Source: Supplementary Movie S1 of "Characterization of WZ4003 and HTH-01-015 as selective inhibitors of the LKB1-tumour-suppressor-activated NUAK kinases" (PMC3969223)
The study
The authors characterize small-molecule compounds directed at the protein kinases NUAK1 and NUAK2, which are activated by the tumour suppressor kinase LKB1. They test the compounds on purified kinases and on cultured cells, and use cells lacking or depleted of NUAK1 for comparison.

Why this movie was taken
It compares two mouse embryonic fibroblast (MEF) lines, wild-type (NUAK1+/+) and homozygous knockout (NUAK1-/-), in a 2D wound-healing assay. Equal numbers of cells were loaded into the two chambers of one insert, one line per chamber, and incubated overnight. The insert was then removed, leaving a 500 µm gap. The two lines face each other across it, left and right; neither the paper nor a label says which is on which side. No inhibitor is mentioned for this movie. The image is greyscale transmitted light, with no fluorescent marker. The methods give one image every 2 min over 15–20 h; no clock or scale bar is printed.

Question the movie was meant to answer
How do cells with and without NUAK1 compare in their shape and their movement into the gap?

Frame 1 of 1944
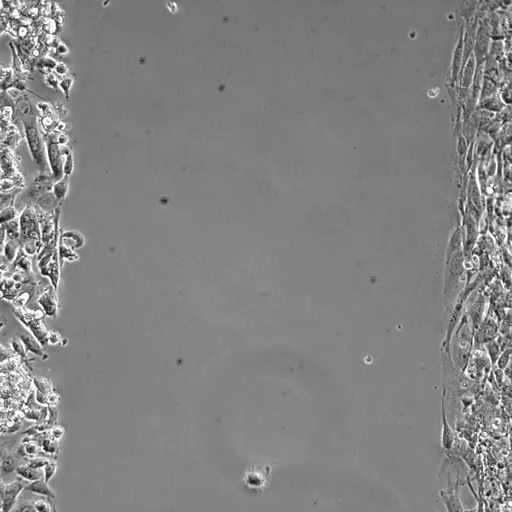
Two mouse fibroblast lines, one with NUAK1 and one without, face a cell-free gap they can now invade. Fibroblasts usually crawl by pushing out actin-rich lamellipodia, gripping the substrate through integrin adhesions, and using myosin II to pull the body forward and release the rear. A free edge relieves contact inhibition on one side and so biases protrusion into the gap. In other work, NUAK1 phosphorylates MYPT1 when cells detach, restraining myosin phosphatase [PMC4109838] and so probably affecting contractility and detachment; the movie asks whether losing NUAK1 alters cell shape and invasion.

Migration has barely begun: both fronts still keep the insert's straight outline, and no cell has crossed into the gap, which holds scattered debris, a few loose cells and one isolated, spiky cell low down that may already be attached. The right-hand fibroblasts are long, spread spindles lying along the border, probably aligned by the former wall. The left-hand cells form a more ragged margin of shorter bodies, rounded phase-bright cells and clumps, with bare patches between them; one curled mass at the edge was probably peeled up as the insert came away. This contrast could reflect genotype, but uneven attachment or removal damage could also produce it, so it cannot tell us which line is the knockout.

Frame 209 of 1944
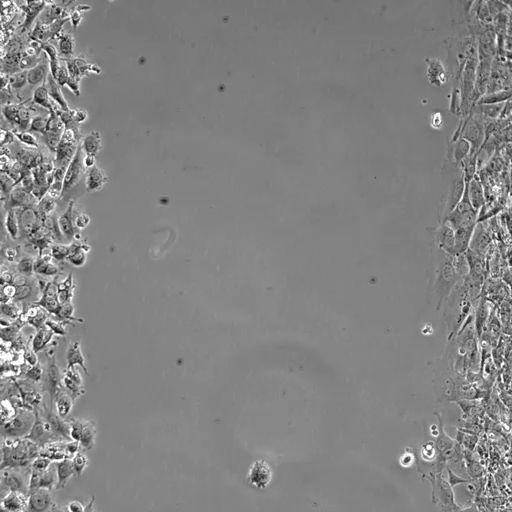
Both lines have started to invade, but in different ways. The left-hand fibroblasts move out as compact, loosely attached individuals: several bodies now protrude past the old border on short, ragged extensions, and the margin has gained a few tens of micrometres. Many of the phase-bright clumps behind have opened into flattened cells, probably by late spreading, with some loss of loose cells, so part of this advance may be recovery and crowding rather than directed crawling.

The right-hand cells extend broad, thin, low-contrast lamellae into the gap while most bodies still lie along the border, keeping their neighbour contacts. This suggests actin-driven protrusion is running ahead of body translocation. Rear retraction needs myosin contraction and adhesion release, steps that NUAK1 could influence, but the genotypes remain unassigned.

One right-hand cell is already an exception. Near the top, a border spindle draws in to a ragged oval, sends ruffles out around its edge, pulls free of its neighbours and moves a short way ahead of the front, meeting a loose bright cell there. Even the more cohesive line can therefore release single cells early.

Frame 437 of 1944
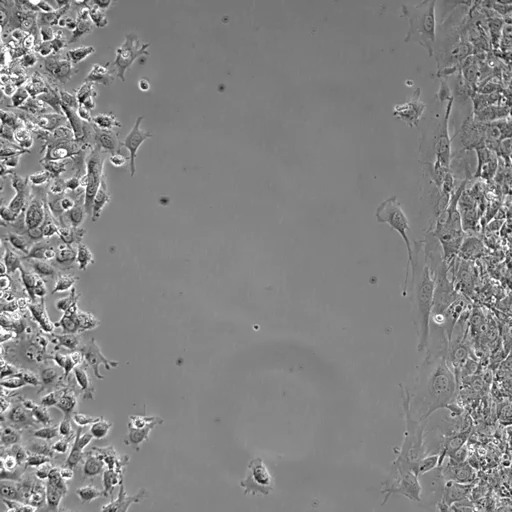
Single cells now break away from both fronts, so body translocation has begun to follow protrusion. On the left, a small fibroblast first pushes processes past the margin, stretches between several pointed arms, then loses contact with its neighbours; others escape above and below it. The margin behind advances only modestly and stays ragged, consistent with weak cell–cell cohesion.

On the right, one border cell has pulled off its neighbours and polarized into a leader, with a broad fan-shaped lamella in front and a long, thin tail behind. That tail suggests front adhesions pull the body forward faster than myosin contraction and adhesion turnover free the rear. Its neighbours creep forward as large, flat cells, many still lying along the border. NUAK1-dependent control of myosin phosphatase could affect rear release, but one tail cannot identify the knockout.

The round cell isolated low in the gap is alive, since it has spread and ruffles in place, while the border cell that detached earlier at upper right crawls farther inward.

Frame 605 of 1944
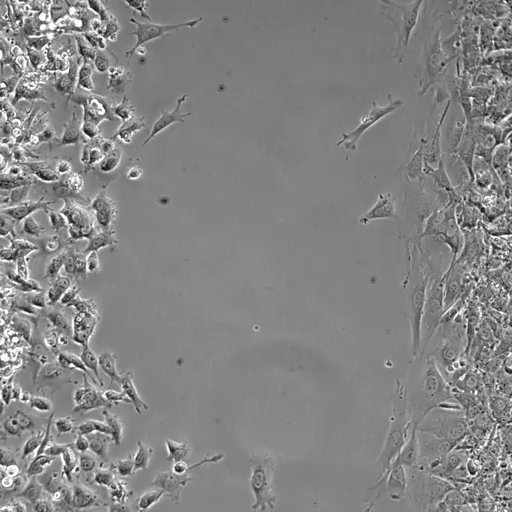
The escaped fibroblasts now complete the crawling cycle, including rear release. On the left, the multi-armed escapee resolves into a front and a rear: one arm pointing into the gap grows and dominates while the opposite arm thins into a tail, touches a small margin cell again, then pulls free and shortens as the body moves forward. Local Rac-driven actin assembly at one end, with myosin II contraction at the other, probably underlies this switch. The small cell it touched then rounds up, from mitosis or detachment. Other left-hand cells also extend long arms, and the lower margin advances.

On the right, the leader's tail retracts early and the cell becomes a compact triangle that gains little ground, so its tail was not a lasting release defect. Its neighbours stay flat and mostly aligned along the border. The isolated low cell reshapes but hardly travels, consistent with free space on all sides giving no directional bias. Genotypes remain unassigned.

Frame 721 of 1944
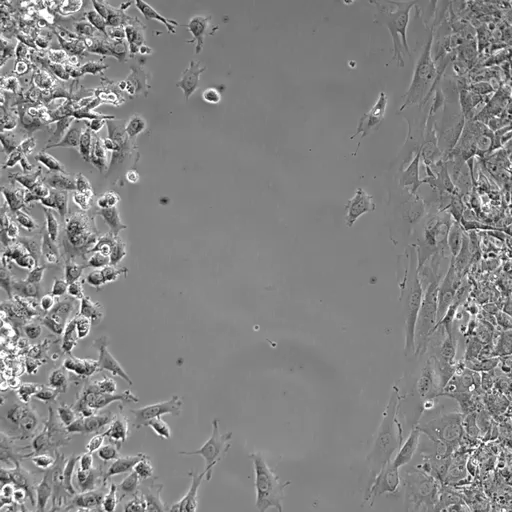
The left-hand escapees now show that free fibroblasts can move well without holding a steady heading. The former multi-armed cell draws in its arms, becomes compact, then repolarizes with a broad front and trailing tail, travelling more along the gap than across it before branching again. This suggests its Rac-driven front collapsed and re-formed elsewhere. Above it, another cell moves its body out along its long arm and then shortens its tail. Several lower cells also advance, so left-hand cells still go furthest.

A left-hand margin cell also spreads a broad, thin lamella, so flat protrusion is not exclusive to the right-hand line. On the right, the leader re-extends and advances modestly, while most neighbours stay flat and aligned along the border.

The small rounded cell at the left margin neither divides nor respreads, making mitosis less likely than poor attachment. The bright round cell newly beside the upper escapees probably drifted in. Genotypes remain unassigned.

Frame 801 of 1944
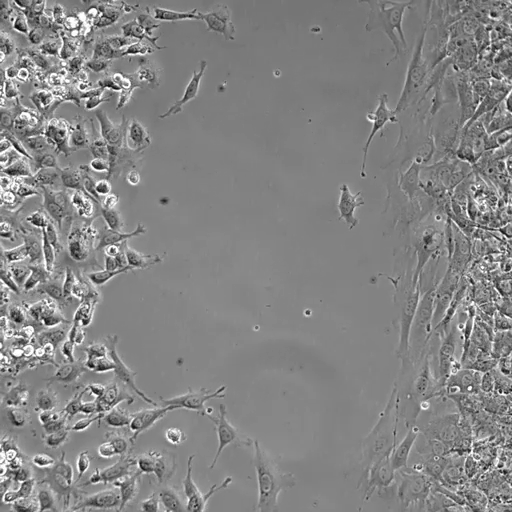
The left-hand fibroblasts still invade furthest, increasingly as a loose network of cells touching by long processes. Near the lower margin, one cell extends a slender arm to an escapee whose own arm reaches deeper into the gap, while the middle margin now sends pointed arms forward. Contacts form and break readily: at the top, a following cell's process reaches the cell ahead, which compacts and then respreads farther into the gap. Contact inhibition, with Rac activity suppressed at the touched side, could explain this.

Protrusion need not carry the body: the free cell below that pair draws in its side arms and becomes a long spindle with little net travel. On the right, the upper detached cell likewise draws out a thin process along the border while touching border cells, and its neighbours stay flat and aligned.

A small lower-left escapee rounds up without visible division, so mitosis and detachment both remain possible. The bright round cell drifts back to the left margin, supporting passive movement. Genotypes remain unassigned.

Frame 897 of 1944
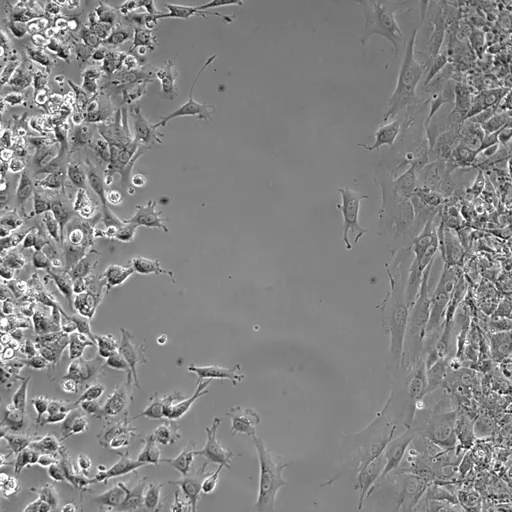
Contact and repolarization now steer individual cells more than either front as a whole. On the left, the upper free fibroblast turns: one end of its spindle forks, the branch facing the gap widens into a new front, and the old upper arm thins into a long tail while another arm touches a margin cell. Competing protrusions probably share a limited pool of Rac-driven actin assembly until one wins. Lower down, the leading escapee draws its body out along its arm and almost separates from its follower, while the slender arm once linking the margin to this pair withdraws. The free cell below shrinks to a thin spindle, then apparently respreads close to its neighbours, so some motility brings little invasion.

On the right, the upper detached cell moves its body along its process and retracts its rear, so that line can also complete the crawling cycle. Flat lower border cells spread thin lamellae farther into the gap without detaching, consistent with stronger cohesion or adhesion. Genotypes remain unassigned.

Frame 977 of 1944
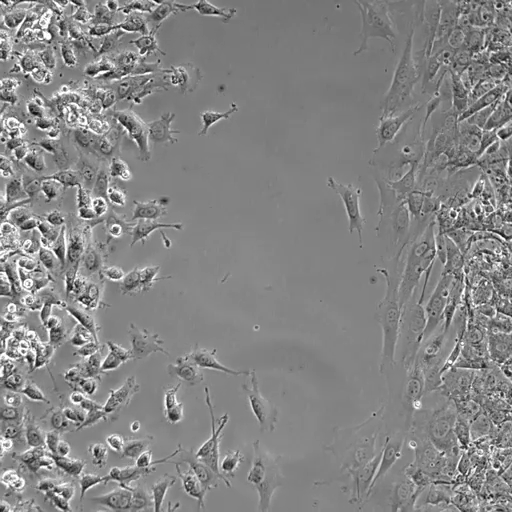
Left-hand fibroblasts keep repolarizing, and their arms now cross one another. Near the middle margin, a cell stretches a thin arm with a swollen tip into the gap while a neighbour pressed against it sends another arm forward across the first. The swollen tip then looks cut off, but its stalk still runs back beneath the neighbour. The arm is therefore probably intact and held by firm adhesion at its tip, with myosin-driven pulling unable to free it yet.

The upper free fibroblast drops its margin contact and compacts with its long tail still attached. It then branches into several arms before contracting again, deeper in the gap: competing fronts, but real net progress. Below, the leading escapee extends a process to the tip of the free cell that had respread lower in the gap, now a spindle, while the cells that followed it become compact. The isolated low cell stays where it was.

On the right, the leader replaces its forked tail with a single one and reaches forward, with little body travel. The upper detached cell loses its gap-facing arm and elongates back against border cells. The flat front barely advances. Genotypes remain unassigned.

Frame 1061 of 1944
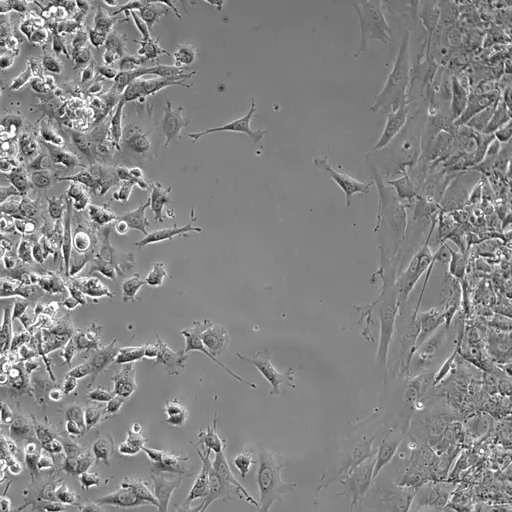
Contact now appears to redirect the left-hand escapees. After the leading escapee's long arm touches the free cell below it, that cell compacts, is drawn toward the contact, then separates and spreads its front away, deeper into the gap. The escapee's body shifts back beside its follower and opens a broad lamella on the opposite side, so its former leading arm becomes a long tail. Mutual reversal fits contact inhibition of locomotion, probably with Rac lowered and RhoA–myosin contraction raised at the touch. Behind them, margin cells line up end to end until they reach this pair, forming a loose chain.

The upper free fibroblast re-extends with a forked front and long tail, gaining ground. Near the middle margin, the thin arm with a swollen tip straightens across its neighbour and is then drawn back into its own cell, so its adhesion released without tearing.

On the right, the leader withdraws its lower tail, turns and reaches a border cell, moving along the gap more than across it. A border cell sends out a ragged, branched protrusion, but the flat front holds. Genotypes remain unassigned.

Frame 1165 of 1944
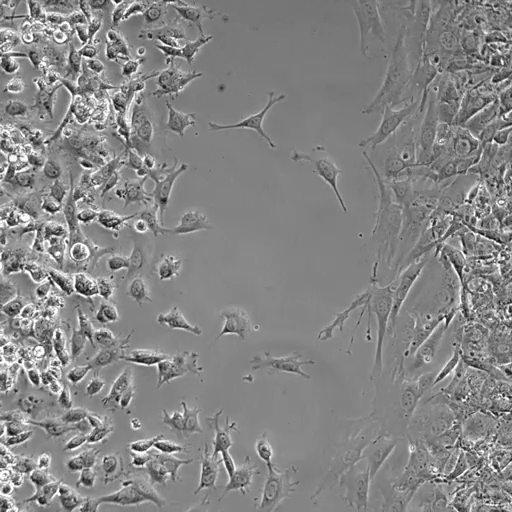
Left-hand fibroblasts again finish crawling cycles by pulling free of their contacts, and tension appears to sever a tail. At the middle margin, a spindle cell extends its arm into the gap, then the body contracts forward and clears its rear; it re-extends backward, touches a margin neighbour and opens a broad front on the opposite side, consistent with contact-biased Rac activity. Lower down, the escapee and follower separate and their chain to the margin breaks. The escapee's long tail ends up detached as a free thread, then shrinks to a small remnant near the free cell it had touched, so myosin pulling probably outpaced adhesion release.

A compact clump among the lower-left escapees respreads as two adjoining bodies. Two bodies already lay stacked within the clump, so two cells spreading apart explains this better than division.

On the right, the leader leaves the border and repolarizes toward the gap. The border cell's branched protrusion consolidates into one thick arm while side branches thin, yet its body stays anchored: protrusion still precedes translocation. Genotypes remain unassigned.

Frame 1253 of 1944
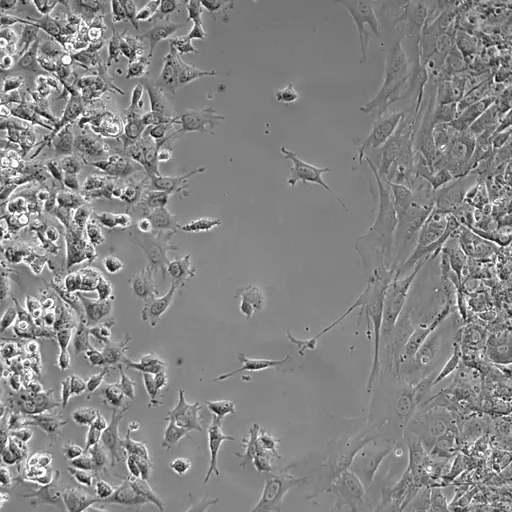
Contact is still followed by collapse and repolarization in the left-hand fibroblasts, but the two partners respond unequally. The upper free fibroblast extends its rear arm back until it touches a margin cell, then pulls the arm away and contracts into a small, spiky body deep in the gap. The margin cell instead spreads a broad front toward it. This fits contact inhibition in one partner, probably RhoA–myosin contraction overtaking Rac-driven protrusion, though early mitotic rounding of the free cell is not excluded. At the middle margin, an escapee releases its long tail, compacts, then re-elongates, completing another crawling cycle. Below it, the former follower returns to margin cells while the escapee contracts and respreads as a fan, so motility again adds little invasion.

On the right, the leader advances modestly, leaving a long tail. The border cell's arm thins into a cable with a branched tip, and a left-hand free cell stretches until its end lies beside that tip; the border cell's body stays anchored, so protrusion and translocation remain uncoupled. Genotypes remain unassigned.

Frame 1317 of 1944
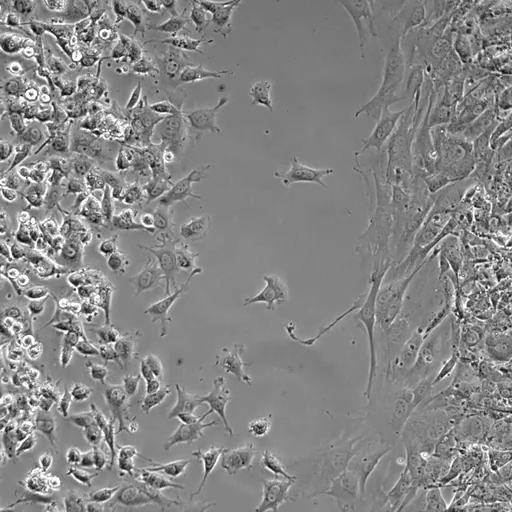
The left-hand escapees repeatedly collapse and respread, but only some turn this into invasion. The upper free fibroblast flattens, shrinks again, then respreads as a single cell closer to its own margin, making mitotic rounding unlikely. The middle-margin escapee likewise compacts and reopens slightly behind its earlier position. Alternating Rac-driven spreading and RhoA–myosin contraction could produce these cycles.

Other cells do gain ground. A middle-margin cell reaches out a long arm, then moves its body forward as the arm shortens. The fan-shaped escapee polarizes, advancing behind a broad front with a narrow rear. The paired lower escapees separate.

The left-hand free cell beside the right-hand border cell's cable turns a broad front toward it, then abruptly compacts and respreads farther away, nearer its own margin. Repulsion is possible, but contact is unresolved. The cable's branched tip simplifies into a hook while its cell stays anchored. The right-hand leader retracts its tail and turns across the gap with little net travel; its neighbours' flat front holds. Genotypes remain unassigned.

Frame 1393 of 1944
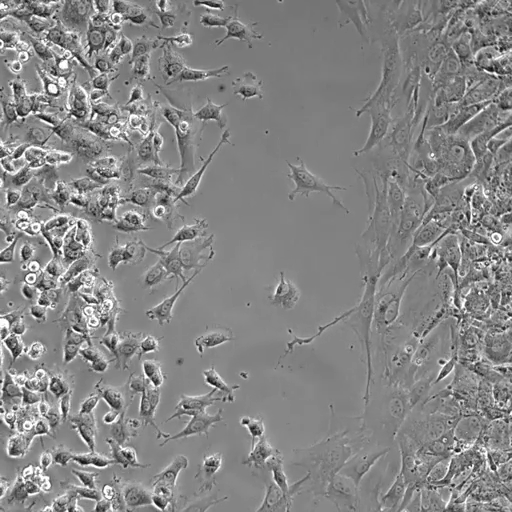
The left-hand fibroblasts still protrude more than they travel. The free cell that had neared the right-hand cable spreads a broad front toward its own margin while its narrow tail ends on the old remnant of its neighbour's tail. It then draws the tail off and crawls back, leaving the remnant behind, so here the rear releases without evidence of tearing. The fan-shaped escapee alternates between compact and spread shapes, gaining little ground. At the middle margin, two cells extend long arms into the gap, one withdrawing its rear arm, yet both bodies barely advance. Beside them, a flat cell opens a broad, ruffled lamella. The upper free fibroblast also cycles through compact and spread shapes without gaining ground.

Lower escapees gather into a chain that reaches, through the isolated low cell, the edge of the right-hand lamella, so the gap is narrowest there, closed from both sides. That flat lamella has itself spread farther. The right-hand cable loses its hook and grows fine side branches, with its cell still anchored. The right-hand leader, well out in the gap, faces the left line with a broad front and pays out a long tail toward its own border, with little travel. Genotypes remain unassigned.

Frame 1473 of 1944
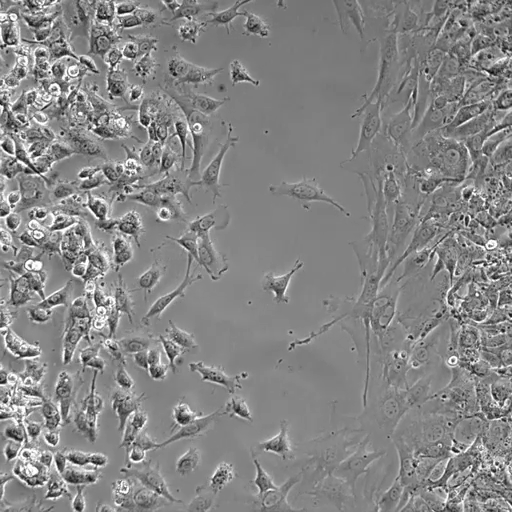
Left-hand fibroblasts fill space in every direction, so much of their motility still adds little invasion. Just behind the upper margin, small cells crowd into a bare patch bounded by a flat cell's curved edge and close it. The free cell that turned back crawls on to rejoin the margin. The broad, ruffled lamella at the middle margin collapses, and narrower bodies there re-form fronts, one pointing along the gap. The spindle above makes real progress, shifting its body forward as its long rear arm shortens. The lower chain loosens into separate polarized cells, though its last members still meet the right-hand lamella. The fan-shaped escapee elongates and compacts without net travel.

The right-hand leader gathers its arms into one front pointing into the gap, while its tail toward its own border stays anchored. Its body hardly moves, so slow rear release probably limits it.

Also on the right, the cable thins and a speck remains beyond its tip, probably torn off. Its cell instead spreads a thin lamella beside the cable's base, suggesting protrusive activity has shifted there while the body stays anchored. Genotypes remain unassigned.

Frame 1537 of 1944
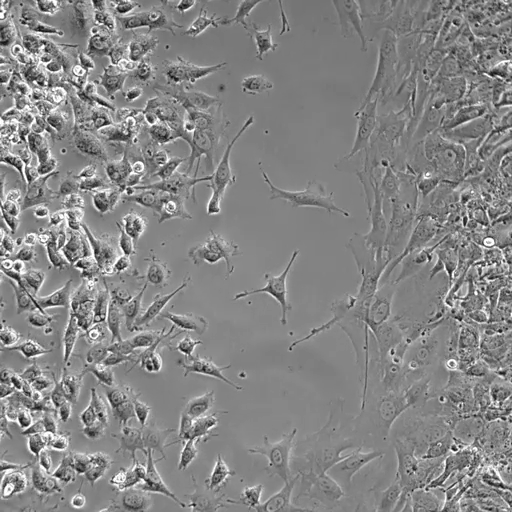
Contact again ends in separation among the left-hand fibroblasts. The middle-margin spindle stretches its rear arm along the gap until it meets the small pair below, where cells line up end to end. The link then breaks, leaving a blunt, thickened end on the spindle and a compact, spiky pair beneath it. Contact inhibition, with RhoA–myosin contraction overcoming adhesion, could explain this, though overlapping bodies obscure who retracted. Above, a margin cell flattens and spreads a broad, thin lamella toward the gap, while the lower escapees contract into a tight group, losing their long link to the margin.

The right-hand leader narrows its gap-facing front into a long arm while its opposite end stays fixed, so its polarity has not become travel. The fan-shaped escapee likewise grows three thin arms in place, probably held under tension between opposing adhesions.

At the right-hand border, the lamella beside the cable draws in and the cable's base thickens, but its tip and body stay anchored. A left-hand escapee spreads several arms against the lower right-hand lamella without crossing it. Genotypes remain unassigned.

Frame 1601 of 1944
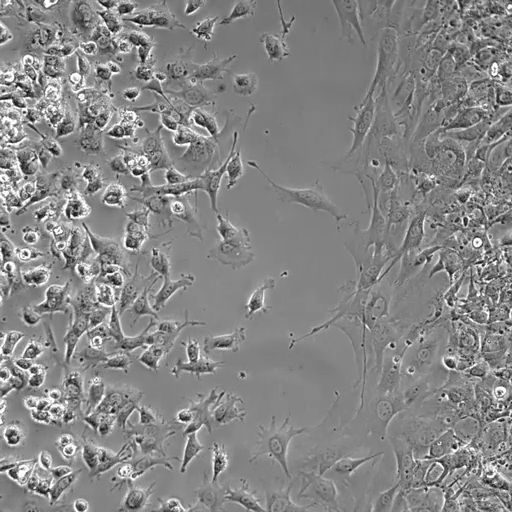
Tension between opposed adhesions now shows itself in the three-armed escapee. It holds its arms stretched for a while, then the upper arm parts from the body: stalk and tip lie free in the gap, still gripping, while the body recoils sharply onto its two remaining arms, which then draw in. The freed piece later lets go and shrinks to a small fragment. This supports the earlier guess of arms under load: myosin II pulling probably broke the arm before its tip adhesions released. The cell stays compact, then re-elongates toward the fragment.

At the middle margin, the spindle's lower end regains contact with margin cells, and two bodies now lie where one was seen: a branched cell tied to the margin and a small one trailing a long tail. Overlap seems likelier than division, since no rounding preceded it. The branched cell's lower arm reaches the spiky pair, one of which opens a broad lamella on the far side, again fitting contact inhibition.

The right-hand leader out in the gap, the cable and the flat front hold position, so this activity adds little closure. Genotypes remain unassigned.

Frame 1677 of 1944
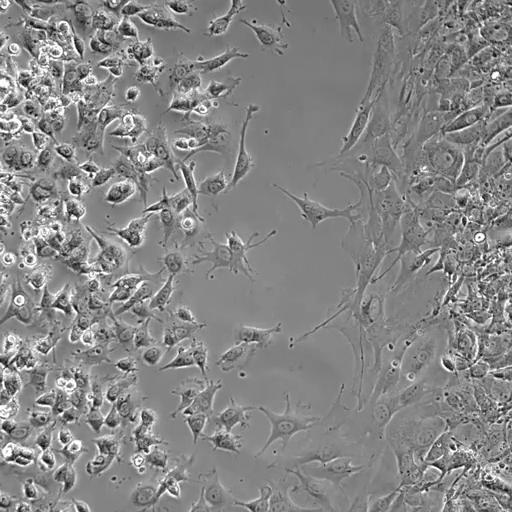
The right-hand leader turns back toward its own line. Its long gap-facing arm shortens sharply, the body thickens, and its other end meets the right-hand border lamella. Myosin II pulling probably overcame the outer adhesions, so a pioneer that had crawled well into the gap rejoins its neighbours with little net travel.

Elsewhere contact brings cells together as often as it parts them. The escapee that lost an arm respreads as a round fan, then rounds up again and lies against another escapee without yet separating, while a round free cell higher up rejoins the margin. At the middle margin, the chain breaks at both ends: the branched cell loses its link to the margin and its hold on the pair below, and contracts beside the trailing-tail cell, which becomes a long spindle in the gap. In the pair, one cell swaps its broad lamella for many arms while its small partner stays on top of it. The nearby flat margin lamella also collapses. The lower escapees fan out and reach the multi-armed cell near the right-hand lamella again.

The right-hand cable and flat front hold. Genotypes remain unassigned.

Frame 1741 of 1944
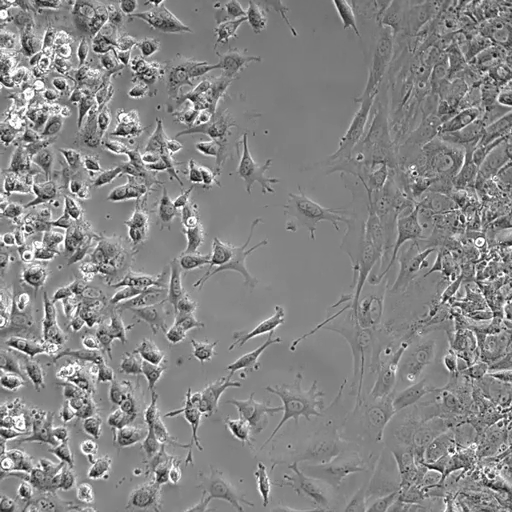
Contact is now followed by reshaping or withdrawal, with little further advance. The right-hand leader, its end against its own border lamella, swaps its two-ended shape for a broad body fringed with short arms and stays in place, with a thin thread still running out where its gap-facing arm lay. Broad contact with its own line probably leaves it no dominant front.

Lower down, the upper of the two paired escapees stretches until its front nears the right-hand cable's tip, then draws back into a taut spindle. The cable does not respond. This would fit contact inhibition, but touch is unresolved. Its partner also narrows, and the two part as parallel spindles.

The long free spindle shortens its upper arm and turns a branched front into the gap. A margin cell elongates to reach the multi-armed pair, while a spiky cell nearby loses its neighbour, which backs toward the margin, and becomes compact. The flat right-hand front holds. Genotypes remain unassigned.

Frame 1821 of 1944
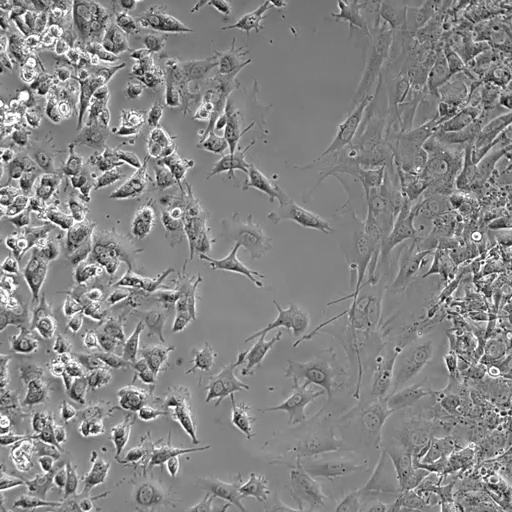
The upper left-hand fibroblasts now line up into a chain that meets the right-hand leader, so the two lines touch within the upper gap. The long free left-hand spindle flattens, compacts, then re-elongates until it meets the leader, while margin cells reach out to join its rear. The leader meanwhile gathers its short arms into a spindle and gains no ground; its far end now stops just short of its own lamella. The gap is thus nearly spanned partly by left-hand advance and partly by a right-hand pioneer that left its border long before. Contact inhibition could hold the leader between the two, with myosin II contraction balancing adhesion.

Contact does not end advance everywhere. The upper paired escapee, which had withdrawn near the cable, spreads a rounded front and moves its body forward past the cable's tip, trailing a long tail, so that retreat was temporary. Lower down, the multi-armed cell shifts inward and flattens against the right-hand lamella; a neighbour apparently compacts, crosses and respreads beside it. The middle pair splits into a flat cell and a branched spindle.

The right-hand cable stays anchored and its flat front barely advances. Genotypes remain unassigned.

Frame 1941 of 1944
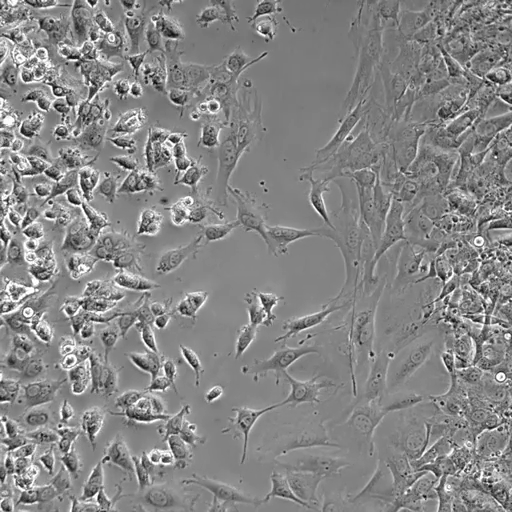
The two lines now bridge the gap as a chain of single cells, with a right-hand pioneer in the middle. At mid-height the left-hand spindle crowds against the right-hand leader, slips past it and parts from it, reaching the right-hand lamella and lying along its curved edge. The leader stretches one end to its own lamella and is touched at the other by the flat left-hand cell, which margin cells join in turn. Contact probably suppresses further Rac-driven protrusion here without breaking adhesion, even between unlike cells.

Below, an escapee compacts, then re-forms as a spindle reaching the opposite lamella. The right-hand cable beside it slips a little at its tip and thins to a faint, broken, beaded strand, so it broke or withdrew without ever moving its cell. Another escapee collapses to a round body, then reopens as one spread cell and settles against a neighbour, so no division is seen.

The upper gap stays open. Overall, left-hand cells are small, weakly cohesive and restless, whereas right-hand cells are large and flat and advance more slowly, mostly as a sheet. NUAK1 loss could contribute to this difference, but unequal attachment remains a confounder and genotypes stay unassigned.

